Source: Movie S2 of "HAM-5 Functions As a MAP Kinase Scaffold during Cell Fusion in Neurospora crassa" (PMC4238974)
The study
The authors looked for proteins whose phosphorylation depends on the MAP kinase MAK-2 in germlings (germinated asexual spores, or conidia). Genetically identical germlings close together can sense each other, redirect their growth and fuse through conidial anastomosis tubes (CATs). One candidate, HAM-5, already known to be needed for fusion, was tagged and followed in living cells.

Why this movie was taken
To view HAM-5 and MAK-2 together in the same living germlings. The strain is homokaryotic and carries both HAM-5-GFP (green) and MAK-2-mCherry (red). Panels: upper left, brightfield; upper right, merge of green and red; lower left, GFP; lower right, mCherry. Spinning-disk confocal, 100x objective. The printed clock (h:min:s) runs from 00:00:00 to 00:29:30 over 60 frames, about 30 s apart. No scale bar is visible. The caption refers to two germlings; several cells are in view and the pair is not marked.

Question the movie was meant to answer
Where are HAM-5 and MAK-2 in neighbouring germlings over time, and how do their distributions compare?

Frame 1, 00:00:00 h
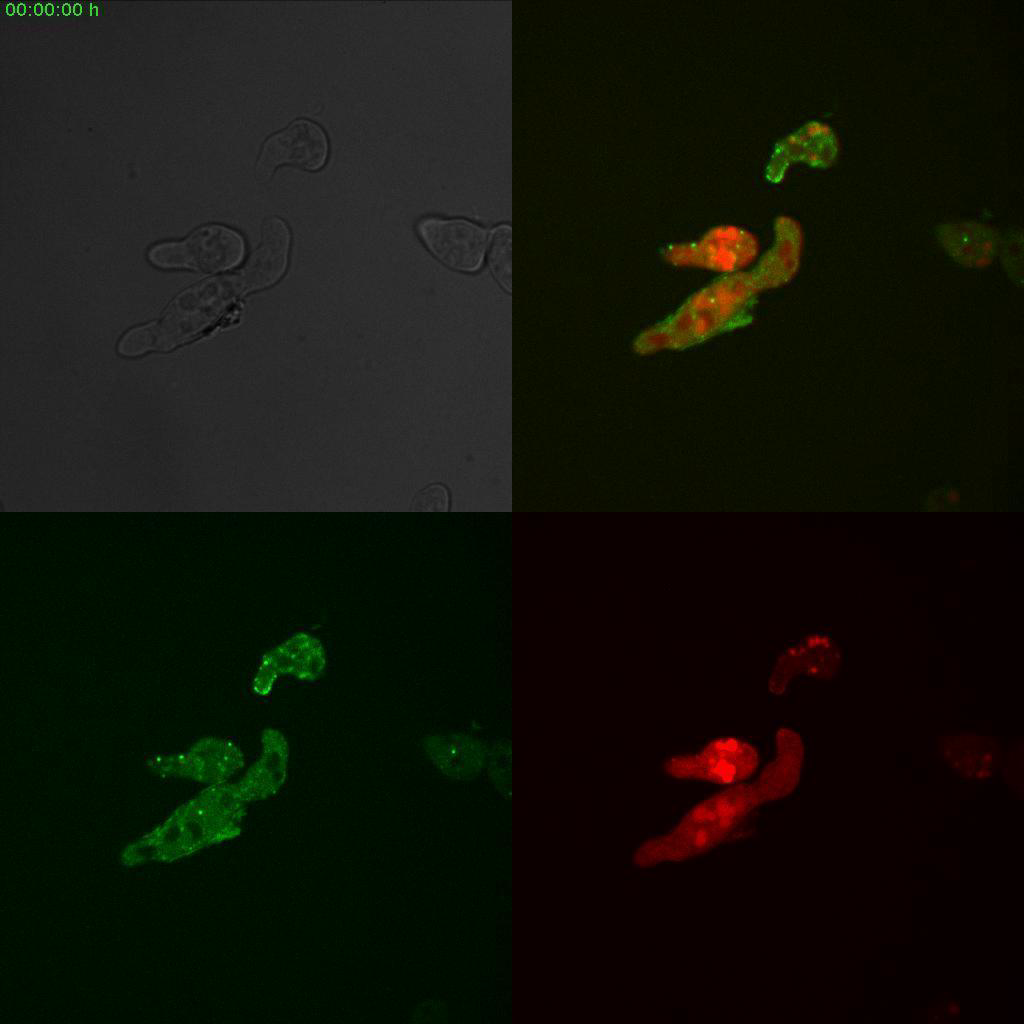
These Neurospora germlings are genetically identical cells that can find each other: each senses a diffusible cue, still unidentified, bends its growth toward the partner and fuses through a CAT. From other work, signalling runs through a kinase cascade ending in MAK-2, and in interacting pairs MAK-2 comes and goes at the tips every few minutes, alternating with another protein, SO (PMC4239118). The movie asks whether HAM-5, also needed for fusion, shares MAK-2's places and timing.

The likeliest pair is the small upper germling and the large one below, whose tubes point at each other across a gap narrower than a spore; they have not touched. The upper germling already concentrates HAM-5 in puncta at its tip and along its tube, whereas the facing tip holds mostly diffuse HAM-5. MAK-2 is mostly diffuse in both tubes, but it faintly lines the upper tip where HAM-5 is assembled, which is easy to miss because this cell holds less than half as much MAK-2-mCherry as its partner. In the large germling, rounded areas that exclude HAM-5 retain MAK-2, probably nuclei. The brightest MAK-2-mCherry bodies, back in the spore bodies, could be nuclei or vacuoles holding degradation-resistant mCherry.

The third germling, its tube pointing away, also carries HAM-5 puncta, so puncta alone do not prove dialogue. The difference between facing tips could be one phase of alternation, but one frame cannot show that.

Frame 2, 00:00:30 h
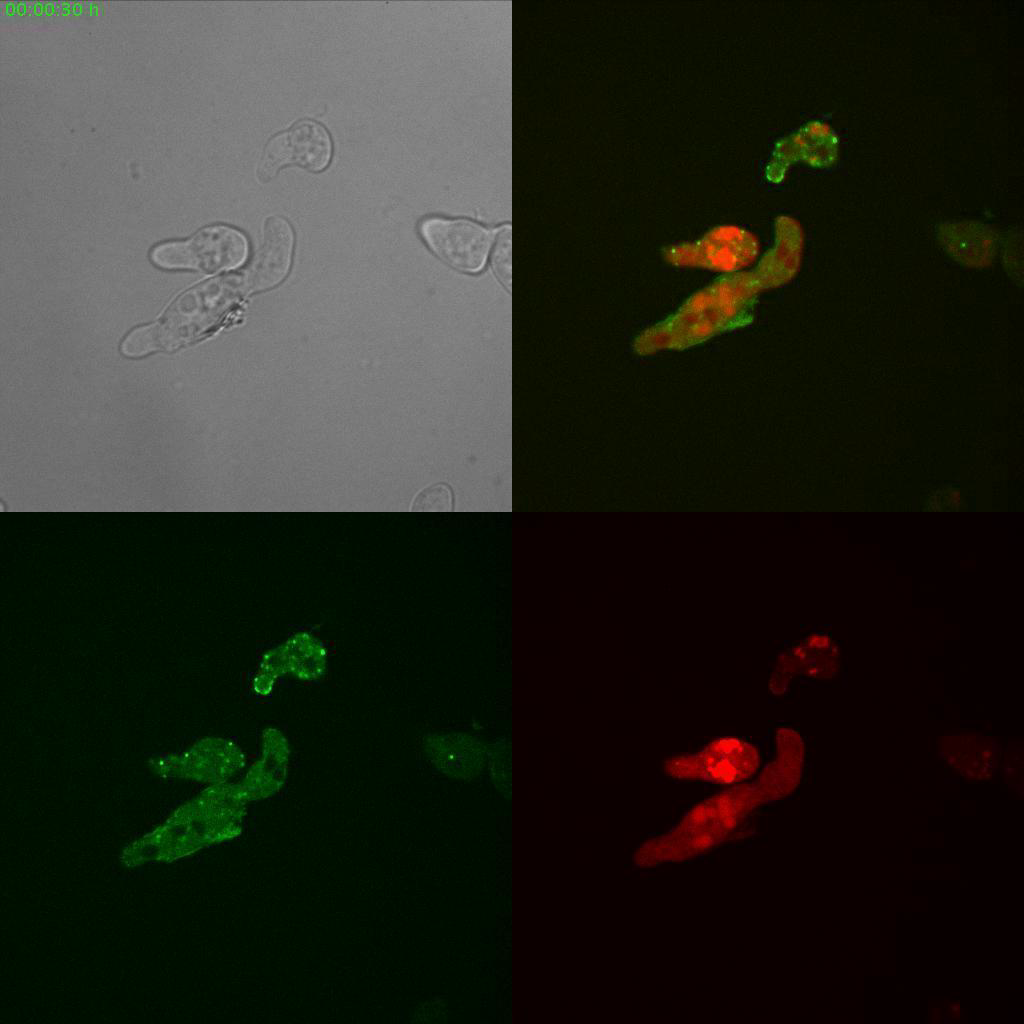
The upper germling keeps HAM-5 assembled at its tip, where the puncta now trace the tip's margin, suggesting that they sit at or just beneath the plasma membrane. MAK-2 still faintly lines the same margin. Other puncta have shifted, and one at the rear of its spore body is brighter. These assemblies therefore seem mobile or able to form and disperse within 30 s, although small focus changes could mimic this in such tiny spots. The tip facing it still holds diffuse HAM-5 and little more MAK-2 than its tube. Because reported MAK-2 cycles take minutes, an unchanged difference over half a minute neither supports nor excludes alternation.

Neither tube has measurably grown, and the gap remains. In the large germling, clearer brightfield shows rounded bodies in the spore body, roughly where MAK-2-mCherry is brightest. That tilts the earlier choice toward vacuoles, probably holding mCherry from degraded fusion protein, so this signal is a poor guide to active MAK-2.

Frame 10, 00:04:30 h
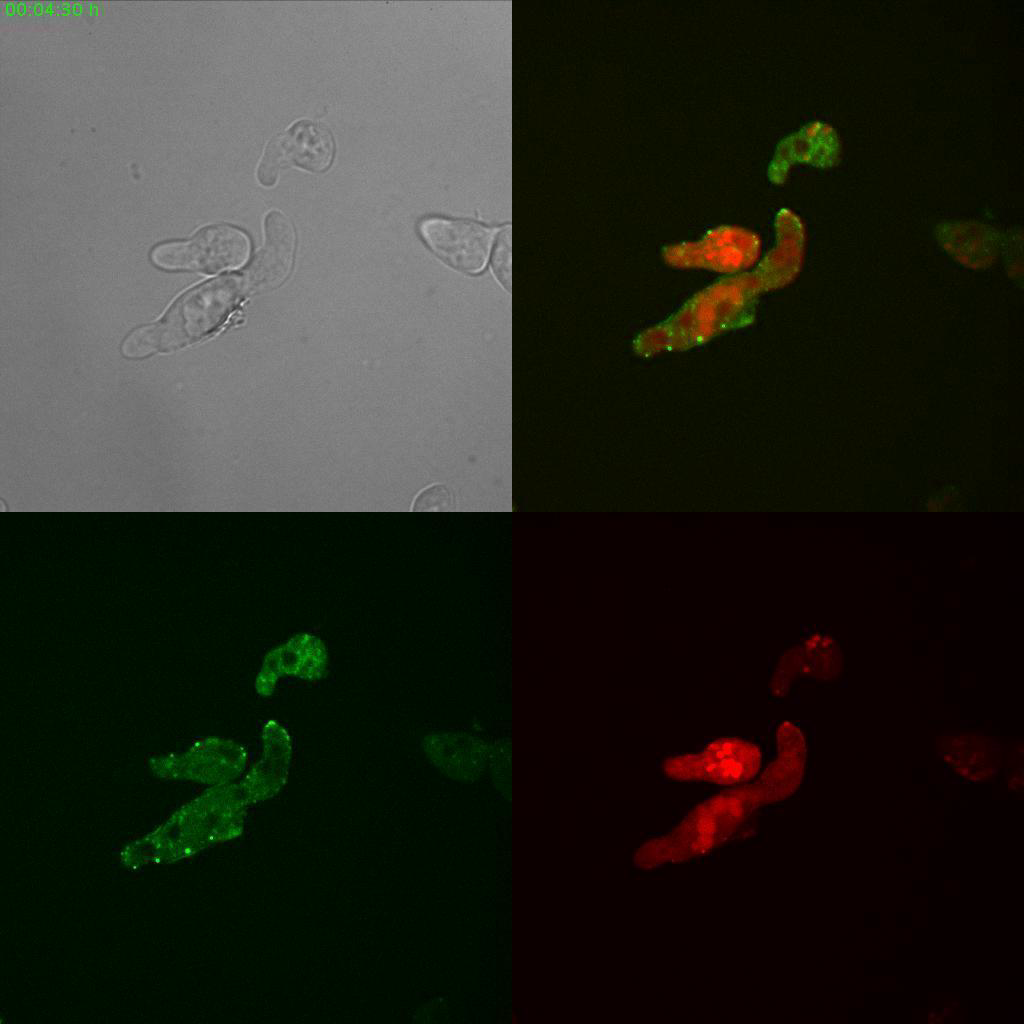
The two facing germlings have swapped HAM-5 states, the first direct sign here of alternation. The upper germling kept puncta at its tip until about 2:30-3:00, then lost most of them to diffuse signal. The large germling's facing tip gained a HAM-5 focus at about 3:00, now a bright cap, so the handover took roughly a minute with some overlap. The large cell also gained puncta along its far flank and opposite end, so assembly probably switched cell-wide, not only at the tip. The neighbour between them keeps its puncta, arguing against a focus shift.

MAK-2 joins the swap. It began gathering at the large tip at about 1:30-2:00, roughly a minute before the HAM-5 focus, and now forms a cap nearly twice as bright as the tube under HAM-5. The faint lining at the upper tip has gone, although a small MAK-2 body without HAM-5 lies there. In other work HAM-5 acts as a scaffold for MAK-2 (PMC4239118); shared arrival fits that, but co-localization alone cannot show it.

The gap has narrowed, mostly through growth of the large germling's tapering tip, without contact. One swap is not yet a cycle; HAM-5 returning to the upper tip would be.

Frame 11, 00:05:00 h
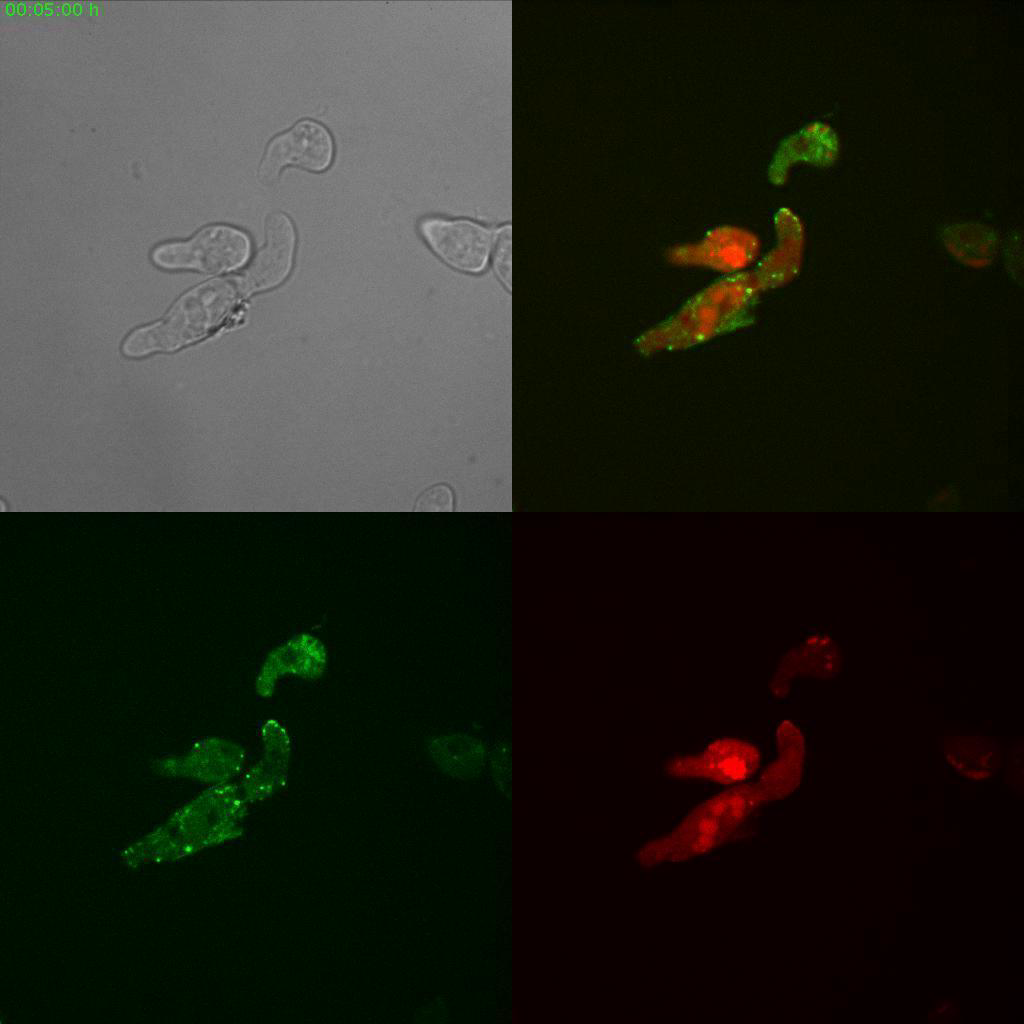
The large germling stays in the HAM-5-assembled state and the upper one in the diffuse state, so the swapped phase is holding. In the large cell, puncta now ring the facing tip and dot both sides of its tube, with more where the tube joins the spore body. This fits assembly continuing at the cell cortex beyond the tip. However, the focal plane has shifted: the cell outlines change in brightfield, and the neighbour's tube blurs and loses its puncta. Some of the large cell's extra puncta may therefore be cortex newly in focus, and the neighbour's loss is not evidence of disassembly.

MAK-2 is still enriched at the large germling's tip but less than 30 s ago, so its cap may be waning, though the new plane could also dim it. Most HAM-5 puncta along the tube have no obvious MAK-2 counterpart. Small amounts of bound MAK-2 could be hidden by its bright cytoplasmic pool. The gap has not measurably narrowed, and HAM-5 has not returned to the upper tip.

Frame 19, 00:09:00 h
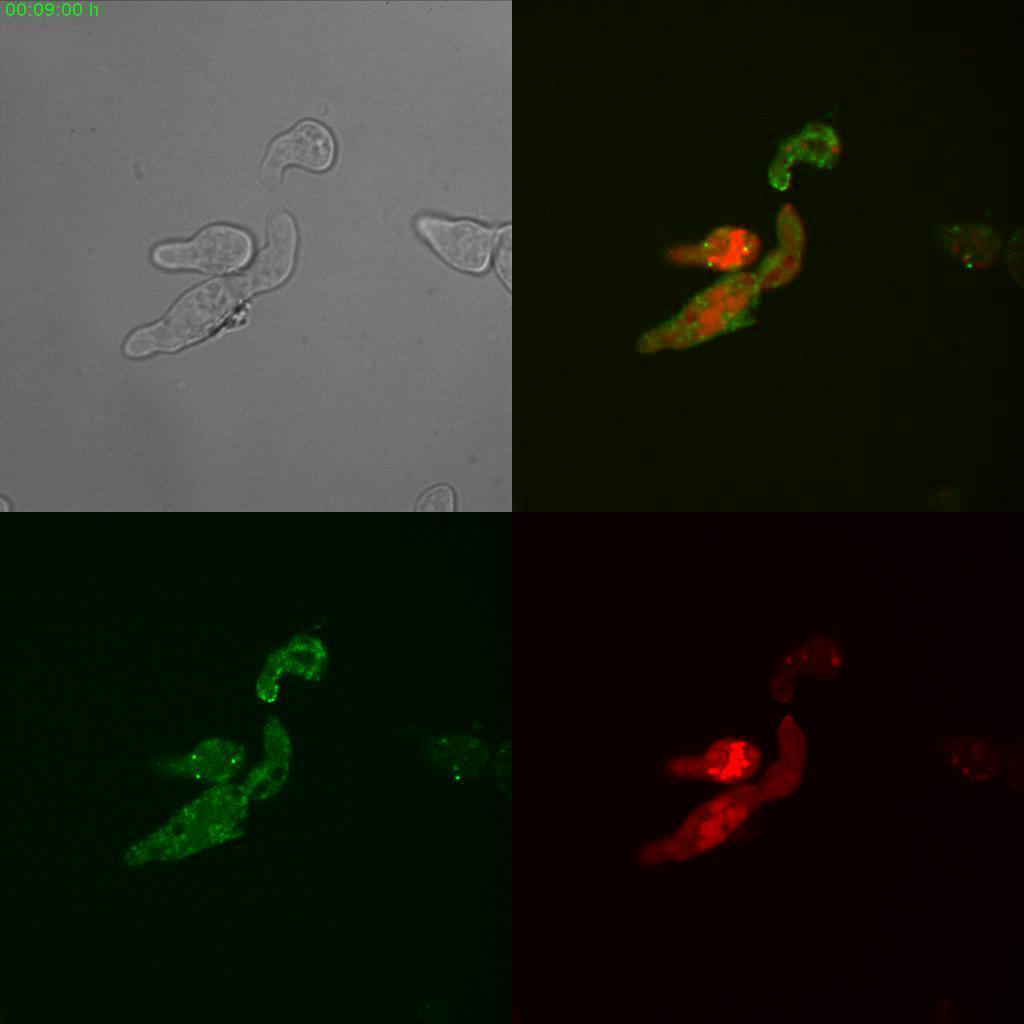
HAM-5 has returned to the upper germling's tip, completing the cycle that the single swap at 4:30 could not establish. The large germling kept its tip puncta until about 5:30 and had largely lost them by 6:30. HAM-5 rebuilt at the upper tip over about 6:30-7:30 and now lines its margin and tube as puncta. Each germling's assembled phase therefore lasts a few minutes, in antiphase with its partner's, a rhythm resembling that reported for MAK-2. Such turn-taking probably lets identical cells alternate between sending and receiving without answering their own signal.

Disassembly again involves most of the large cell, leaving mainly diffuse HAM-5 and faint mottling. Bright puncta persist in the neighbour and the distant cell, so bleaching or defocus is an unlikely cause.

MAK-2 cycles too. Its cap left the large tip by 5:30, about a minute before the HAM-5 puncta, and the tip matched the tube until 8:30. From 7:30 MAK-2 faintly lines the upper margin with HAM-5. At 9:00 a small MAK-2 cap reappears at the large tip, where HAM-5 is still diffuse, so MAK-2 may be arriving ahead of the next HAM-5 phase. The gap has roughly halved, with both tips advancing, but they have not touched.

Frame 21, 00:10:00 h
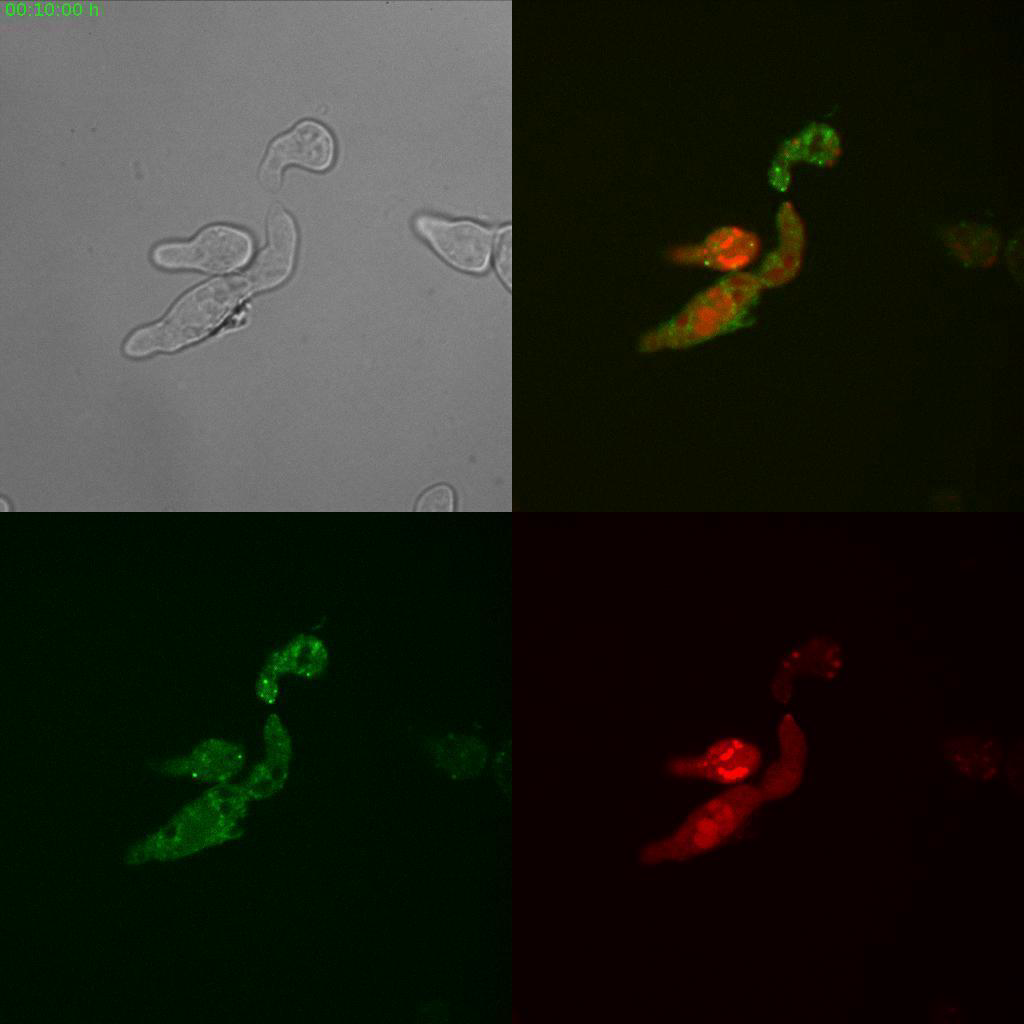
The upper germling is still in its HAM-5-assembled phase, now about three minutes long, but its tip assemblies are remodelling. The near-continuous lining of puncta has given way to a few separate bright spots. This could be clustering or the start of disassembly, though a slight focus change could also thin the lining. The large germling's facing tip remains mostly diffuse for HAM-5, so the next HAM-5 handover has not clearly begun.

MAK-2 keeps the small cap that returned to the large germling's tip a minute ago, still without a matching HAM-5 cap. As in the previous cycle, MAK-2 becomes visible there before HAM-5 does. Visible HAM-5 clustering is therefore not needed for the first MAK-2 to gather, although HAM-5 outside visible puncta could still bring it. MAK-2's faint lining of the upper tip is less distinct.

The large spore body now shows two kinds of compartment: voids in HAM-5 with only modest MAK-2, probably nuclei, and brighter MAK-2-mCherry bodies, probably vacuoles. In the neighbour, similar bright bodies change shape within a minute, which also fits vacuoles. The gap narrows only slightly, without contact.

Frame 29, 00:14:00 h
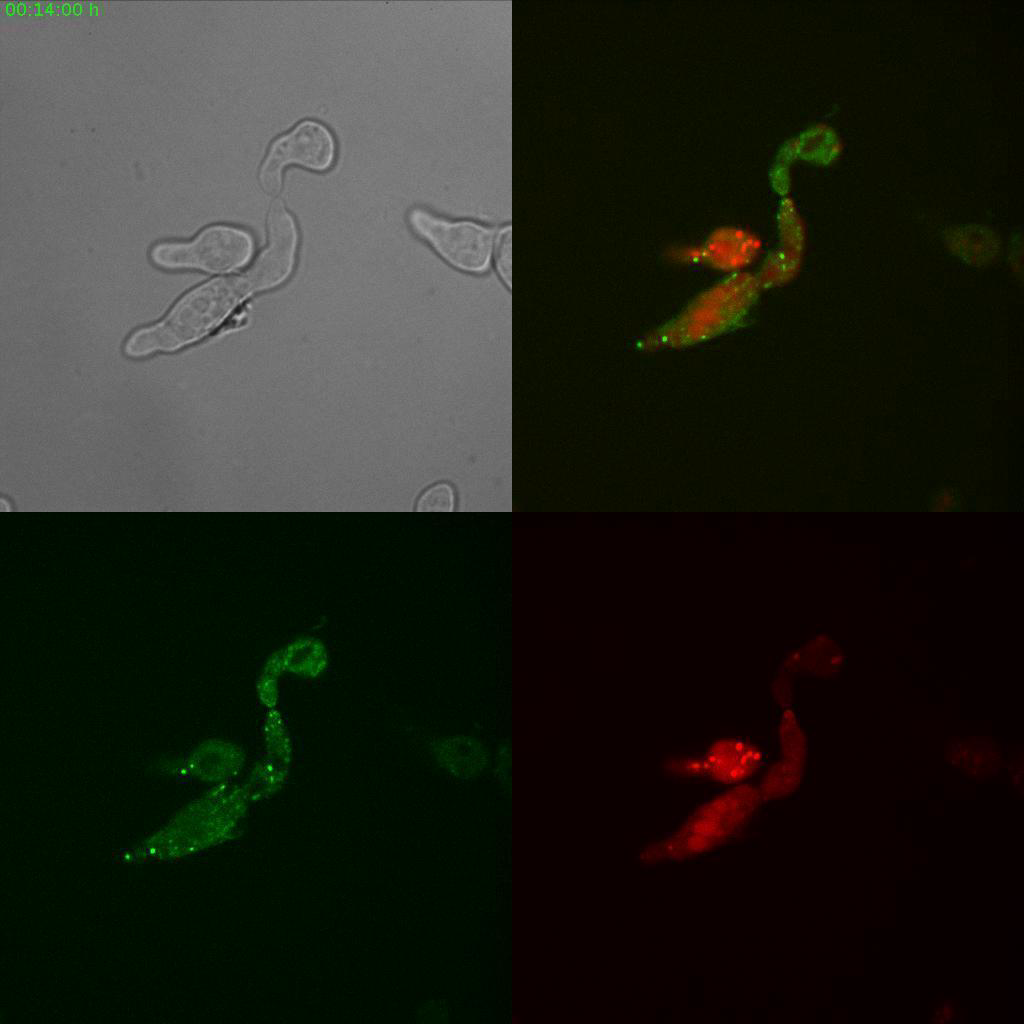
The germlings have switched again, and their tips now appear to meet. By 10:30 the large germling has rebuilt a bright HAM-5 focus at its facing tip, which becomes a cap by about 12:00, while the upper germling loses most of its puncta over the next minute or two. The large cell's previous assembly began near 3:00, so its cycle takes roughly 7-8 minutes. Assembly again spreads beyond the tip: puncta appear along its tube and at its opposite end from about 11:30-12:00.

MAK-2 builds up with HAM-5: the cap already present at 9:00-10:00 strengthens to more than twice the tube level at 11:00-12:00, then weakens with HAM-5 toward 14:00. A bright HAM-5 punctum at the cell's opposite end also carries MAK-2 from 12:00 to 13:30, so co-assembly is not confined to the tip. Most puncta along the tube still lack a clear MAK-2 counterpart.

The last gap closes at about 13:30-14:00. MAK-2-mCherry remains much dimmer in the upper cell, so there is no sign of cytoplasmic mixing; the walls between them probably remain. Whether alternation now stops is the next test.

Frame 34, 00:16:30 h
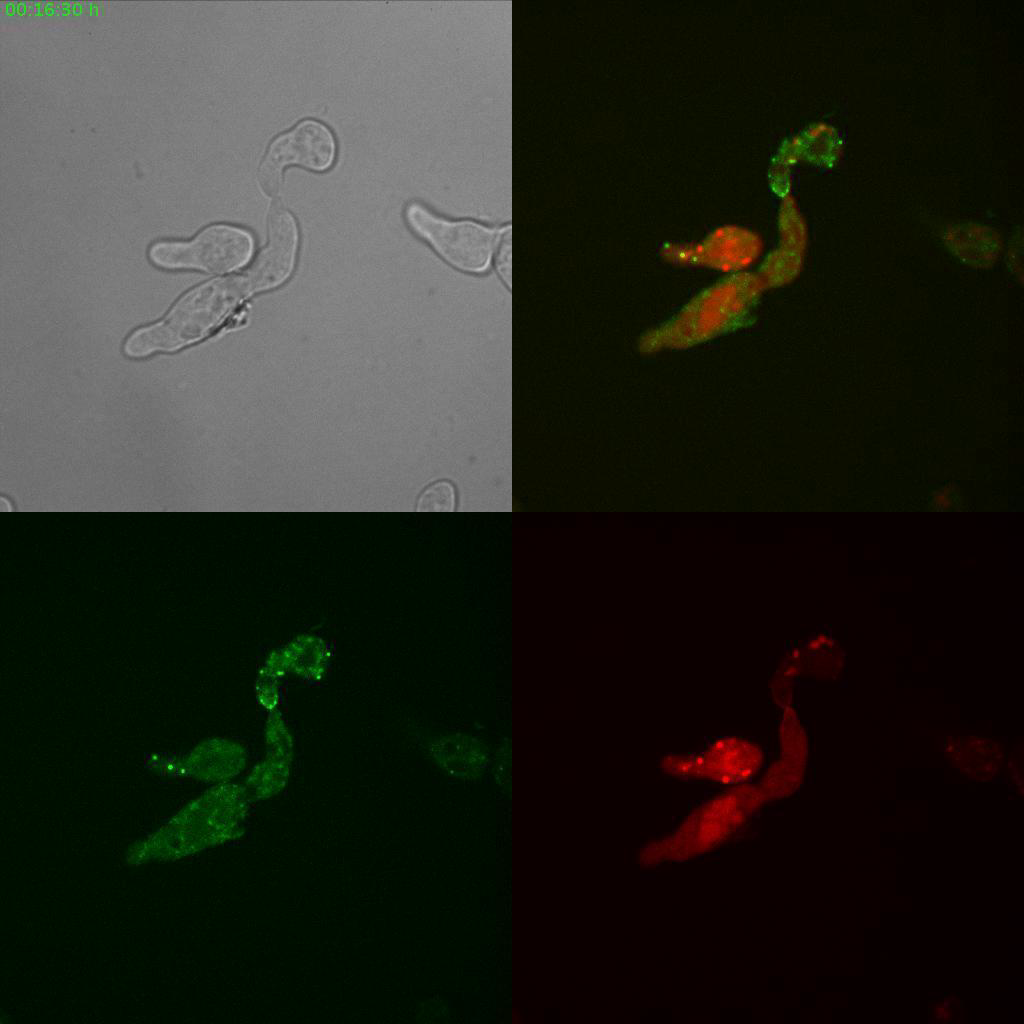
Apparent contact has not stopped the alternation: HAM-5 has handed over again. The upper germling starts rebuilding HAM-5 at its tip at about 14:30 and has a bright cap against the partner by 15:00-15:30. By 16:30 puncta line the tip margin and dot the tube and spore body. Its previous assembly began near 6:30-7:30, so its cycle is also about 8 minutes, matching its partner's. The large germling's contact focus fades over about 14:30-15:30, and its opposite end loses its bright puncta by about 15:00, leaving diffuse HAM-5. The two phases briefly overlap again.

MAK-2 now faintly outlines the upper tip with HAM-5, while its cap at the large tip has sunk almost to the level of the tube. This supports shared timing, though the upper signal is weak. The brighter MAK-2-mCherry bodies in the upper spore body are probably vacuoles.

MAK-2-mCherry remains much dimmer in the upper cell, so cytoplasmic mixing is still not evident. The partners may still be signalling across intact walls before fusion.

